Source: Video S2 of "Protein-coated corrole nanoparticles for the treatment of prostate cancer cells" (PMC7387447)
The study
The authors coat corroles (small, fluorescent, lipophilic ring molecules) with human serum albumin (HSA) to make nanoparticles, add them to cultured DU-145 human prostate cancer cells, and test how they interact with the cells and what they do to them. The main compound, (2)Ga, carries gallium; (2)H3 is the same ring without metal.

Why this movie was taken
It is part of a comparison of the metal-free and gallium forms. Live DU-145 cells were loaded with the calcium indicator Fluo-8 AM (brighter when intracellular calcium rises; 4 µM for 30 min, then washed, in the matching movies) and given (2)H3/HSA nanoparticles. The text gives 20 µM; how Videos S2 and S3 differ, and any extra illumination, is not stated in the available material. Single greyscale panel, presumably the Fluo-8 channel, widefield, ×20 objective. Clock at upper left (min:s), 00:00 to 10:00; 21 frames, about 30 s apart. No scale bar.

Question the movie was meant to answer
Does the calcium signal in the cells change over 10 min with (2)H3/HSA nanoparticles, and if so, when and in which cells?

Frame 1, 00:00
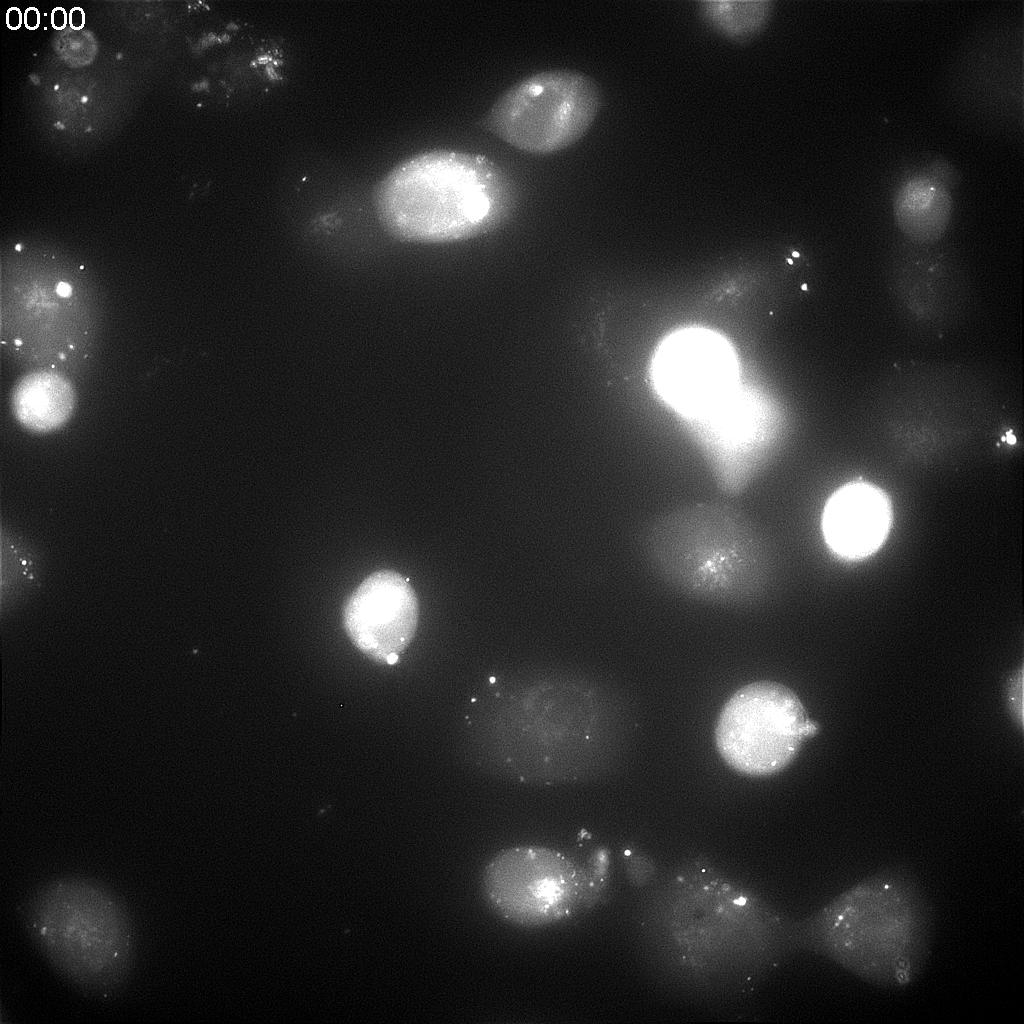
These DU-145 prostate cancer cells normally hold cytosolic calcium near 100 nM, against millimolar levels outside, using pumps in the plasma membrane and ER. Fluo-8 AM crosses the membrane, esterases trap it inside, and it brightens when it binds calcium. The experiment asks whether albumin-coated, metal-free corrole disturbs that balance. From other work, such particles can enter by endocytosis, and lipophilic rings could perturb membranes or, if illuminated, generate oxidants. Any of these could let calcium in or release it from stores.

The population is already very uneven at the start. Spread cells are dim, consistent with low resting calcium, and several carry puncta, some clustered beside the probable nucleus. These are probably dye sequestered in endosomes or lysosomes, though corrole fluorescence leaking into this channel is not excluded. Compact, rounded cells are much brighter, and one bears a small surface protrusion that may be a bleb. They may be stressed, loosely attached or dividing, with raised calcium, but a rounded cell also stacks more dye in the light path, and Fluo-8 is not ratiometric, so brightness alone cannot give concentration. The brightest cells are saturated and could hide a further rise. The dim, spread cells are therefore the most informative ones to follow.

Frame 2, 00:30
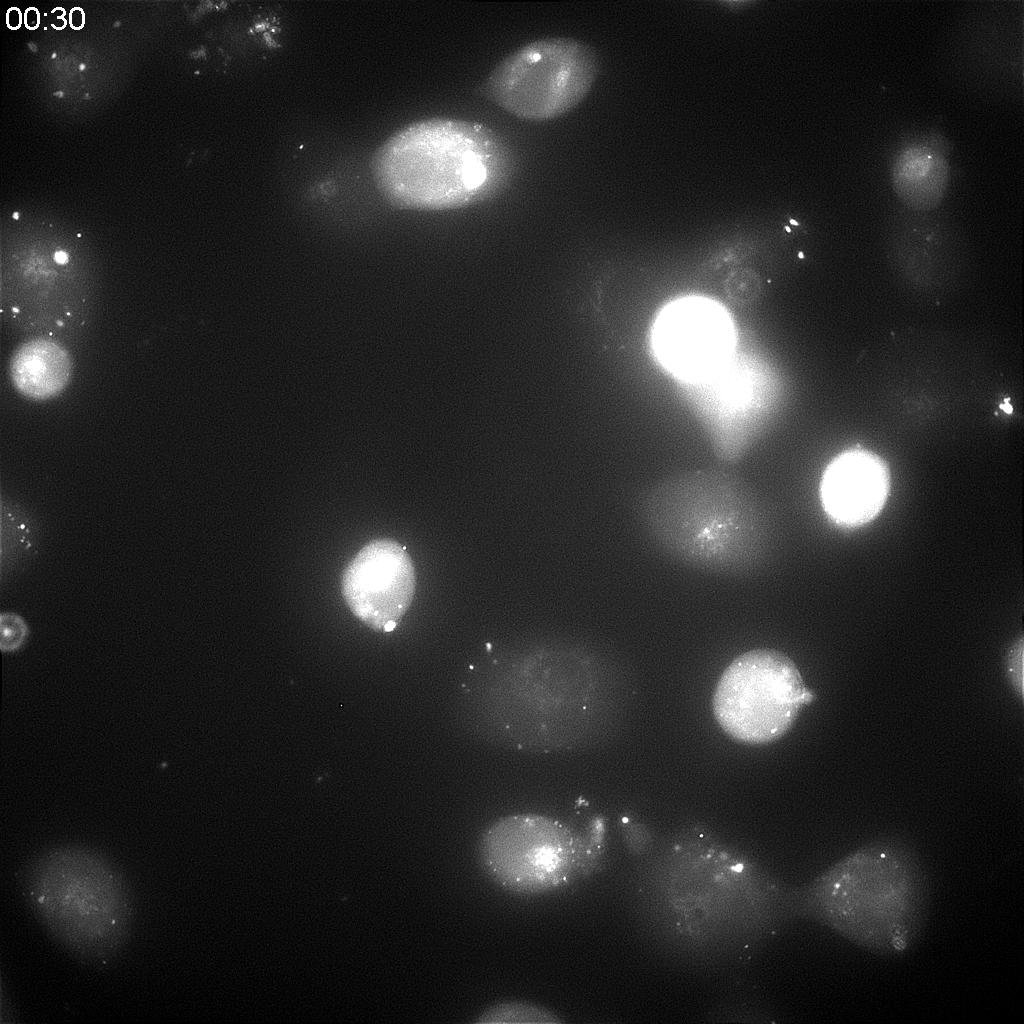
The cells do not mount a calcium response in this first half-minute; their Fluo-8 signal slips instead. Most unsaturated cells dim by a few percent, and a few spread cells near the edges of the field dim by about 15–25%. No cell brightens. The whole field shifts at the same time, so uneven illumination or focus could account for much of this, alongside early bleaching or dye leakage. Calcium release from the ER or opening of membrane channels can raise cytosolic calcium within seconds, so no sustained surge is under way. A brief spike between frames, or a rise in the saturated cells, would be missed.

The cells have not migrated: all shift together, as a stage movement would produce. Puncta largely keep their arrangement within each cell, so most of these probable endosomes or lysosomes show little net transport. The small protrusion on the rounded cell persists, leaving open whether it is a bleb or an adhesion remnant. Faint ringed spots come and go independently of the cells and are probably out-of-focus floating particles, not newly formed vesicles.

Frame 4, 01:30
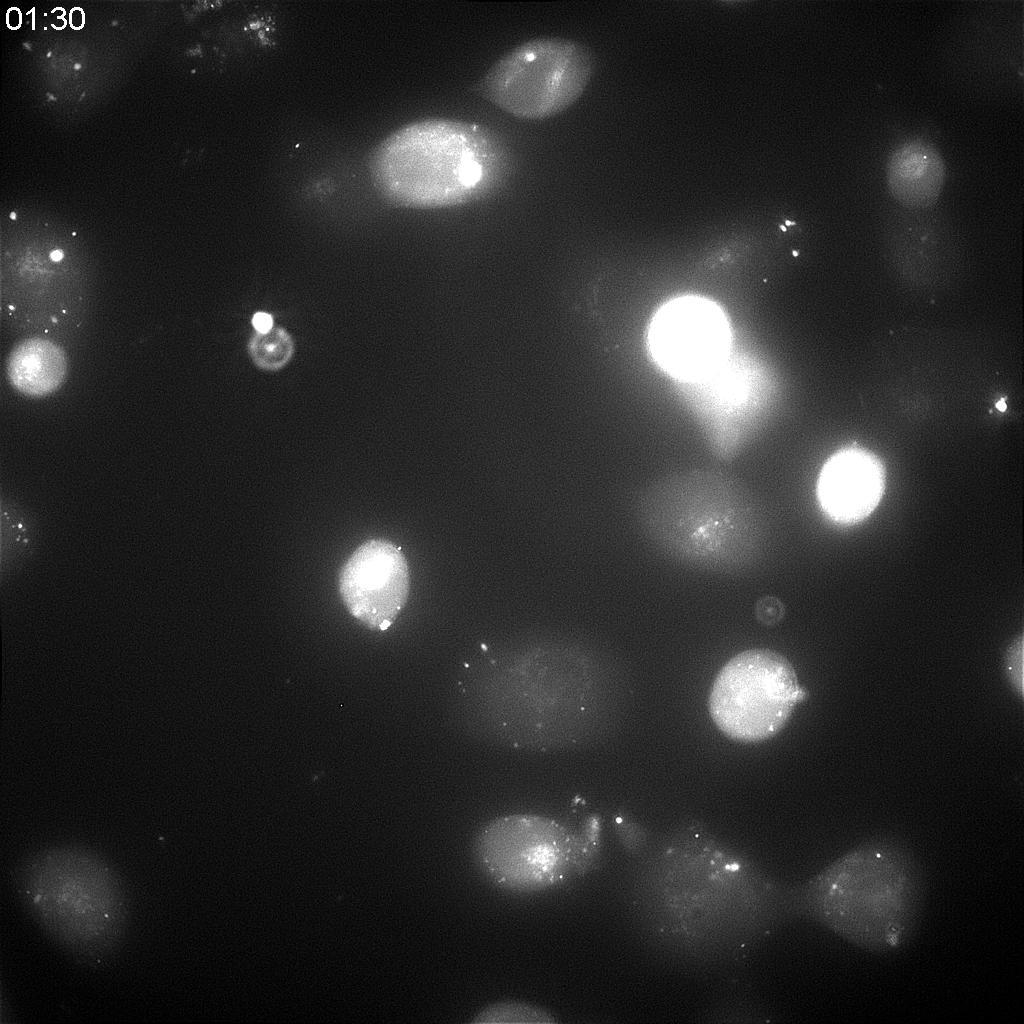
The DU-145 cells show no calcium rise at a minute and a half, but they are losing signal. Nearly every unsaturated cell, spread or rounded, has dimmed since the start, by about a tenth once the surrounding medium is subtracted. Pumps in the plasma membrane and ER are probably keeping pace with any calcium leak, while the dye itself bleaches or seeps out. No cell empties abruptly, as would be expected if the nanoparticles had torn large holes in the membrane. A smaller leak, or a rise in the saturated cells, remains possible. Endocytic uptake typically takes minutes, so a delayed effect is not excluded.

The small protrusion on the rounded cell has neither grown nor retracted, which makes an actively cycling bleb less likely. Softening of puncta and fine texture in several cells fits the same loss of dye signal, or a small focus drift, better than organelle loss.

A bright body beside a ringed one appears in cell-free space within 30 seconds, too fast for a migrating cell; these are probably drifting debris, dye-filled fragments or aggregated nanoparticles.

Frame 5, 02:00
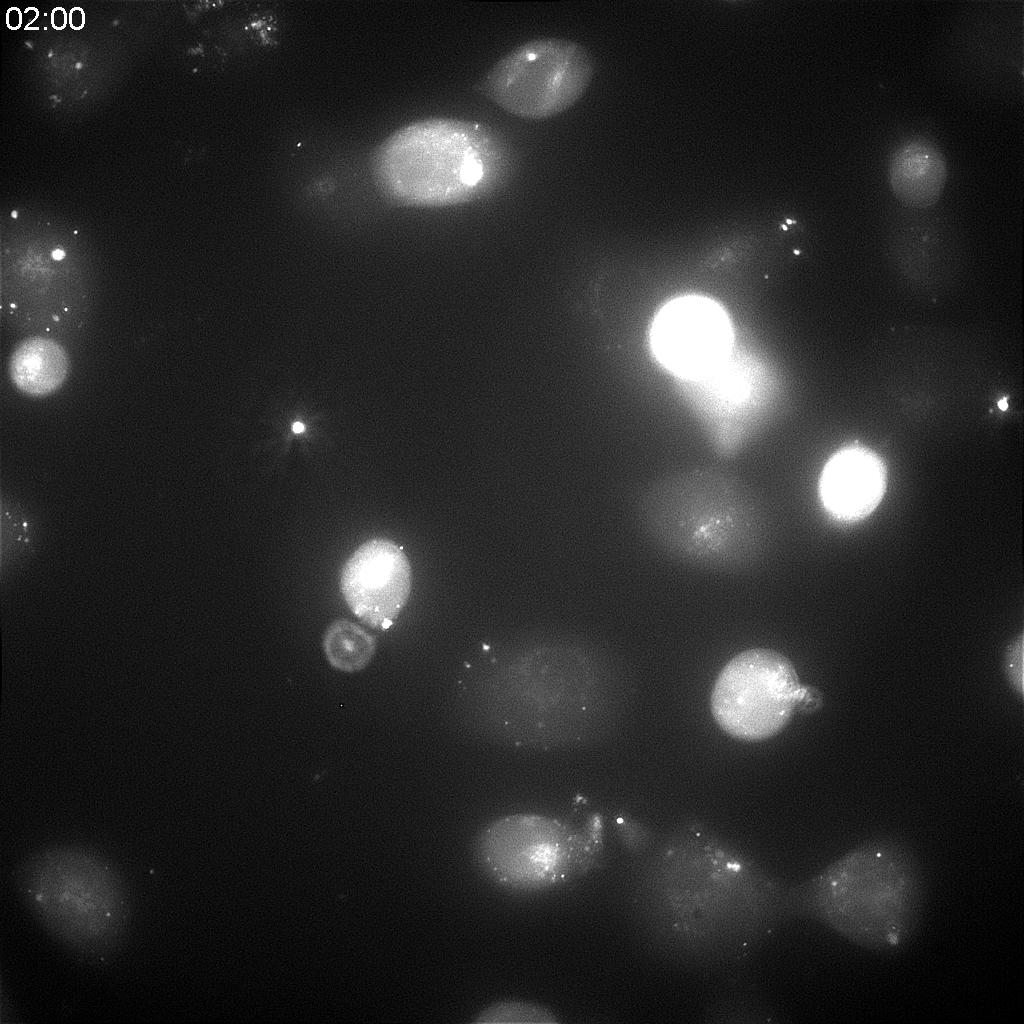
The DU-145 cells still show no calcium response at two minutes. The spread and unsaturated rounded cells all dim a few percent further, none brightens, and none empties suddenly, so calcium clearance appears to hold and the membrane shows no gross breach. The fully saturated cells remain uninformative. Such an even, population-wide decline fits bleaching or slow dye efflux better than calcium falling in every cell at once.

What moves is outside the cells. The bright body and its ringed neighbour have probably separated and drifted the same way at different speeds, and a fainter ringed spot seems to have taken a similar course, as suspended particles would in slowly flowing medium. The rounded cells stay in place relative to their spread neighbours, so they are probably still anchored to the substrate rather than detached.

One ringed body now lies against a bright rounded cell; whether it is touching, or passing above, cannot be told. The protrusion on the other rounded cell seems to have gained a ringed tip, but the fainter drifting spot overlapping it explains this better than a growing bleb.

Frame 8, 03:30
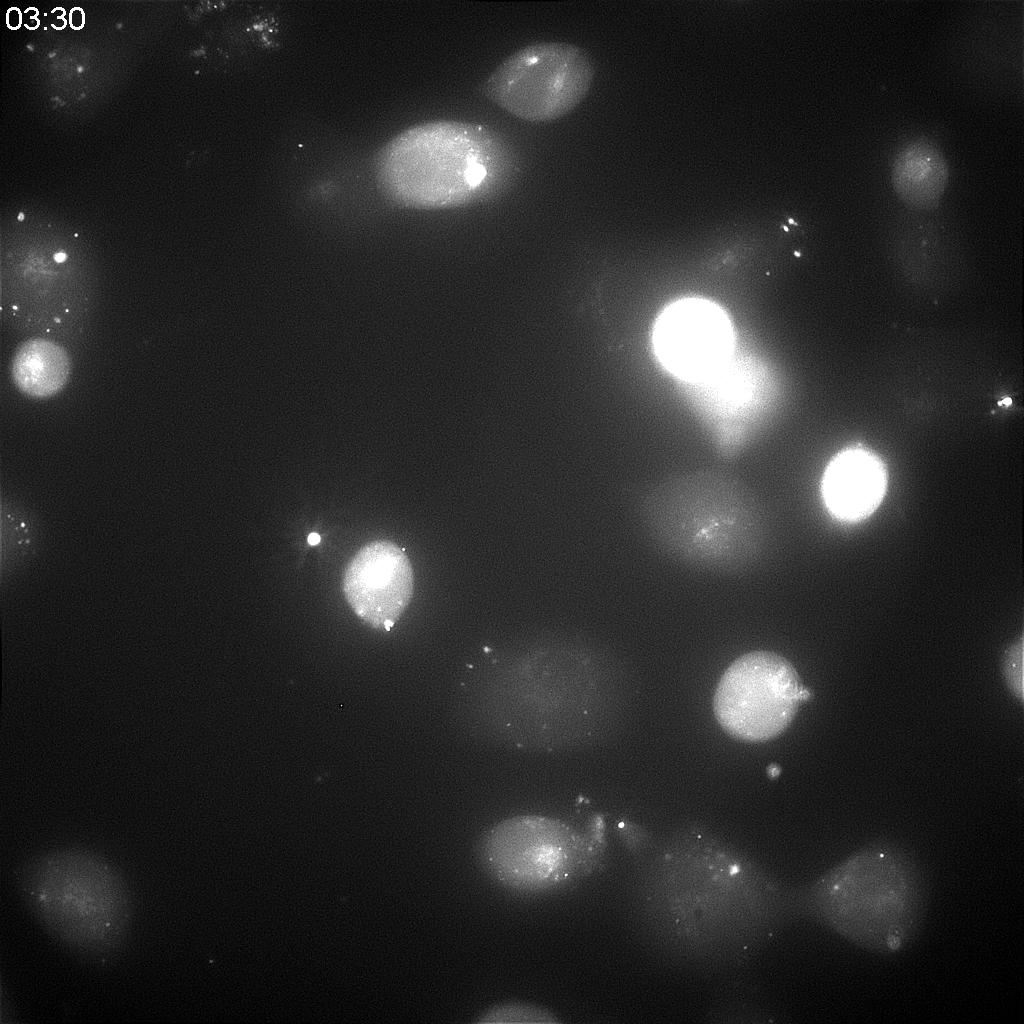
The DU-145 cells show no calcium rise at three and a half minutes; their Fluo-8 signal keeps ebbing, now to about five-sixths of its starting level in the typical unsaturated cell. The cell-free medium meanwhile has brightened by roughly a quarter since 00:30. Cells fading as the medium brightens is what slow dye efflux would give: organic anion transporters can export Fluo-8, which then binds calcium outside [PMC4078004]. Bleaching of the cells plus fluorescence from the added particles is another possibility. Whatever metal-free corrole is doing, it has not overwhelmed calcium clearance, though brief spikes between frames would be missed.

The rounded cell that seemed to have a ringed neighbour now stands clear of it. The body swept past within 30 seconds and blurred into a wider ring, so it did not stay bound or get engulfed. A separate bright body drifts toward the same cell. The other rounded cell keeps only its original short protrusion: the fainter body moved off, supporting overlap over bleb growth. That body slowed and sharpened as it went, perhaps settling toward the cell layer, but its identity as corrole nanoparticles remains unproven.

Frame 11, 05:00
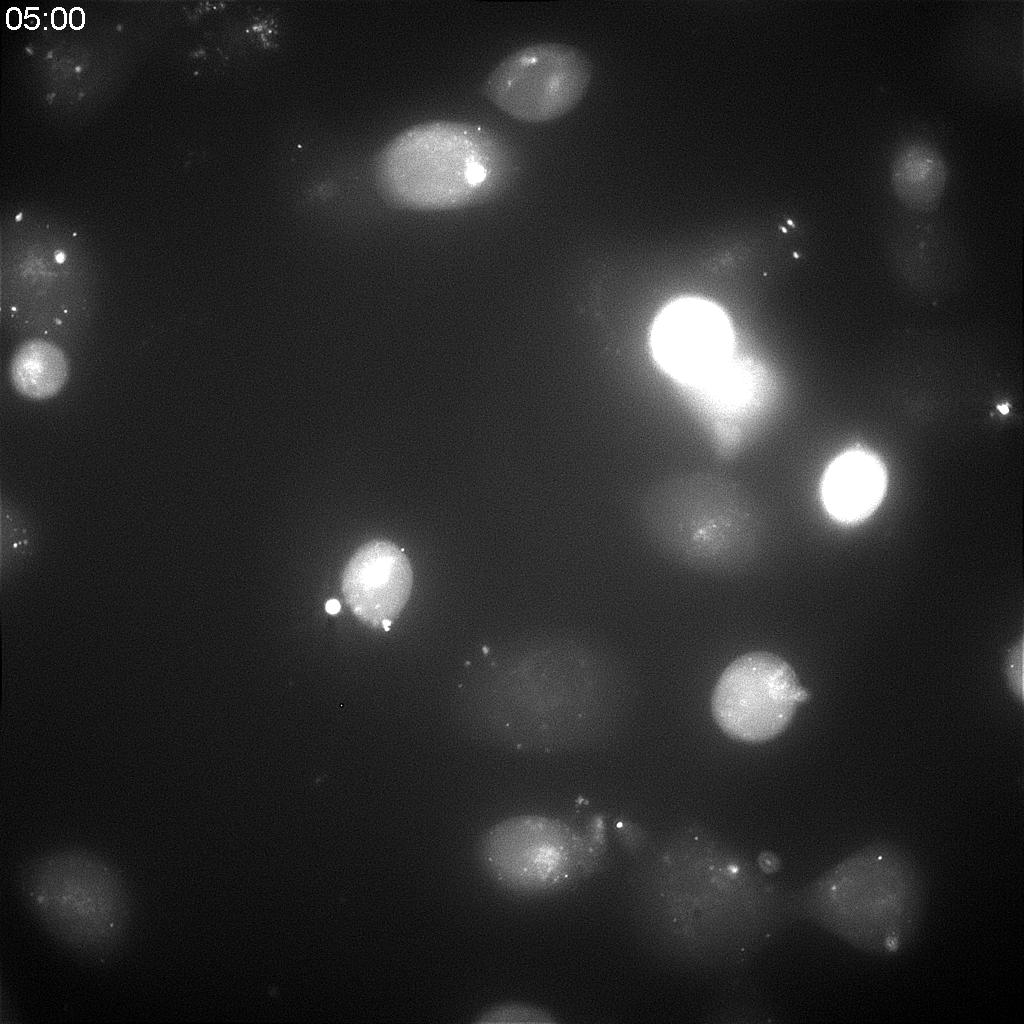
The DU-145 cells show no calcium rise by five minutes, halfway through the recording. Every measured unsaturated cell has faded, typically by about a fifth, and the bright rounded cells' saturated patches shrink with it, while the medium between cells continues to brighten. Calcium clearance is probably coping with any nanoparticle effect; slow dye efflux, bleaching or both are lowering the signal.

A bright suspended body drifts toward one rounded cell, seems to meet its edge at 04:30, then slides along its flank, where a narrow gap is visible at 05:00. The cell neither flares nor brightens on that side, and its outline does not wrap around the body, so there is no sign of stable adhesion, engulfment or a contact-triggered calcium rise, though a brief spike would be missed. The body slows to about a third of its speed near the cell, as drag close to a surface could explain.

The fainter body drifts the same general way into the space between two spread cells, alternating between ring and compact spot. It is probably tumbling or changing height, which weakens my earlier reading of steady settling.

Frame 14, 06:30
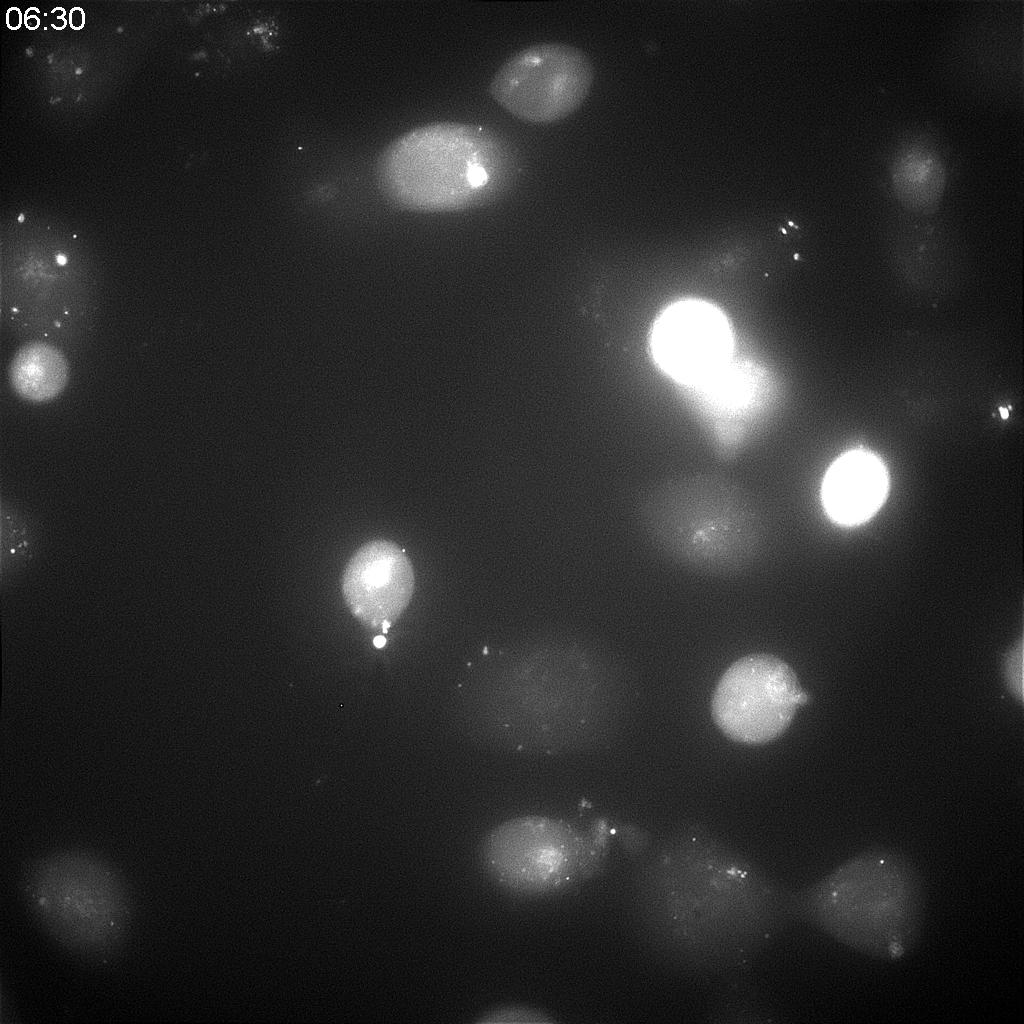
The DU-145 cells still show no calcium rise at six and a half minutes. Spread and unsaturated rounded cells alike keep fading, to about three-quarters of their starting signal, with no step in either direction.

In one of the two joined spread cells, a compact bright spot, whole at 05:30, elongates by 06:00 and breaks into several smaller puncta by 06:30. Neighbouring puncta in the same cell stay equally sharp, so a focus change is a poor explanation. A cluster of endosomes or lysosomes is probably separating along the cytoskeleton; a single organelle fragmenting is possible. The cell around it does not brighten, so there is no sign of a calcium burst accompanying the event.

One rounded cell keeps company with the bright body, which follows its curved edge to the pole and ends beside the puncta there. It moves unevenly, slowing around 06:00 and then advancing again. Such close tracking for two minutes makes weak, rolling adhesion more plausible than my earlier note allowed, though flow deflected around the cell could also produce it. The cell shows no local flare and no engulfment. The fainter body instead passes between two spread cells and leaves the field, so they did not capture it.

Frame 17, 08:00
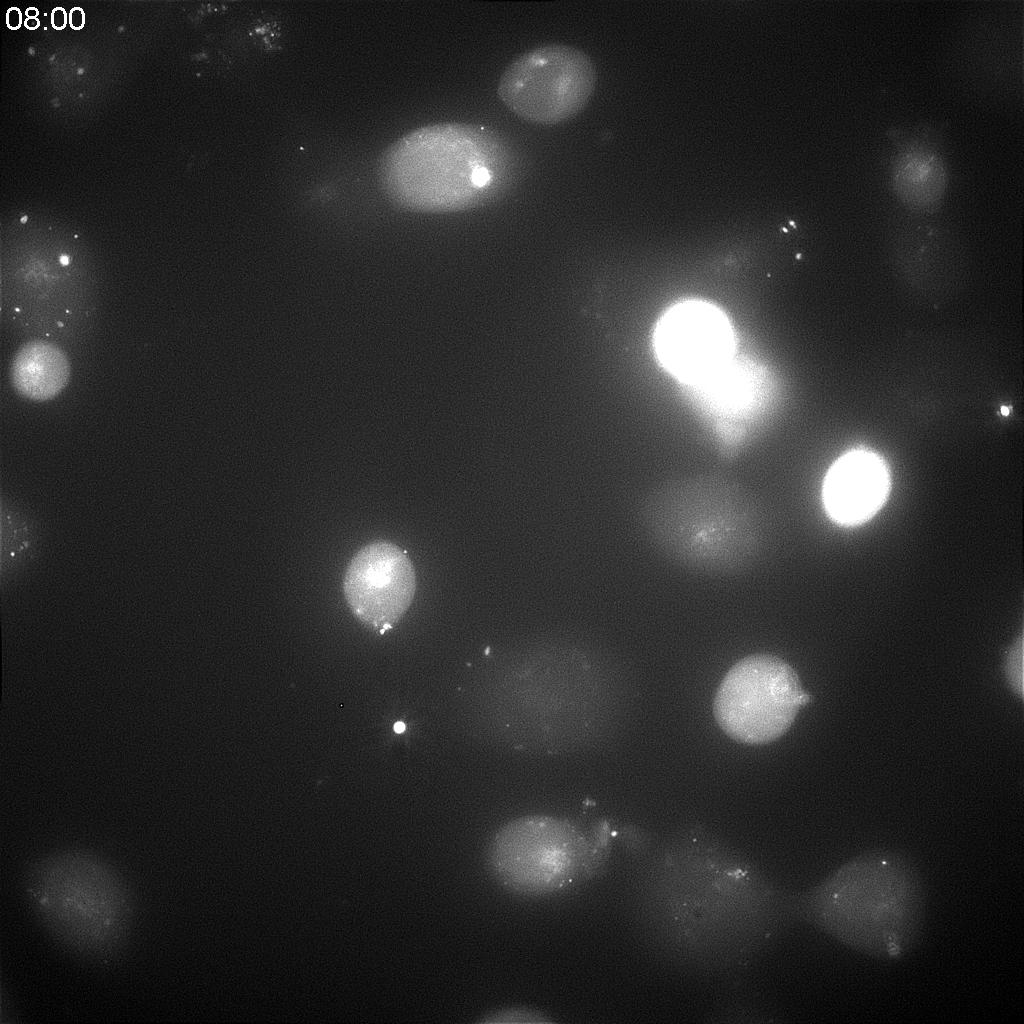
The DU-145 cells show no calcium rise at eight minutes. Every unsaturated cell continues its slow fade, to about 70% of the starting signal, and the medium keeps brightening. No cell empties suddenly, so the membrane shows no gross breach, although gradual dye leakage is plausible.

The rounded cell that had the bright body at its pole has now lost it. The body is clear of the cell by 07:00, when it speeds up and blurs wider as if it had changed height, and keeps drifting away, swaying sideways, without visibly pulling out the membrane. The cell's polar puncta stay behind. Any adhesion was therefore brief and reversible, and deflected flow alone could explain the earlier tracking. The cell does not flare as the body leaves.

Elsewhere, one compact cell slowly draws in its tapered end and looks rounder, probably by cortical contraction or partial loss of adhesion there. Its Fluo-8 signal does not rise with this, so the change gives no evidence of calcium-driven contraction or nanoparticle injury.

The vesicle cluster that broke up in the spread cell stays divided and rearranges within a short row, so the small organelles probably remain mobile.

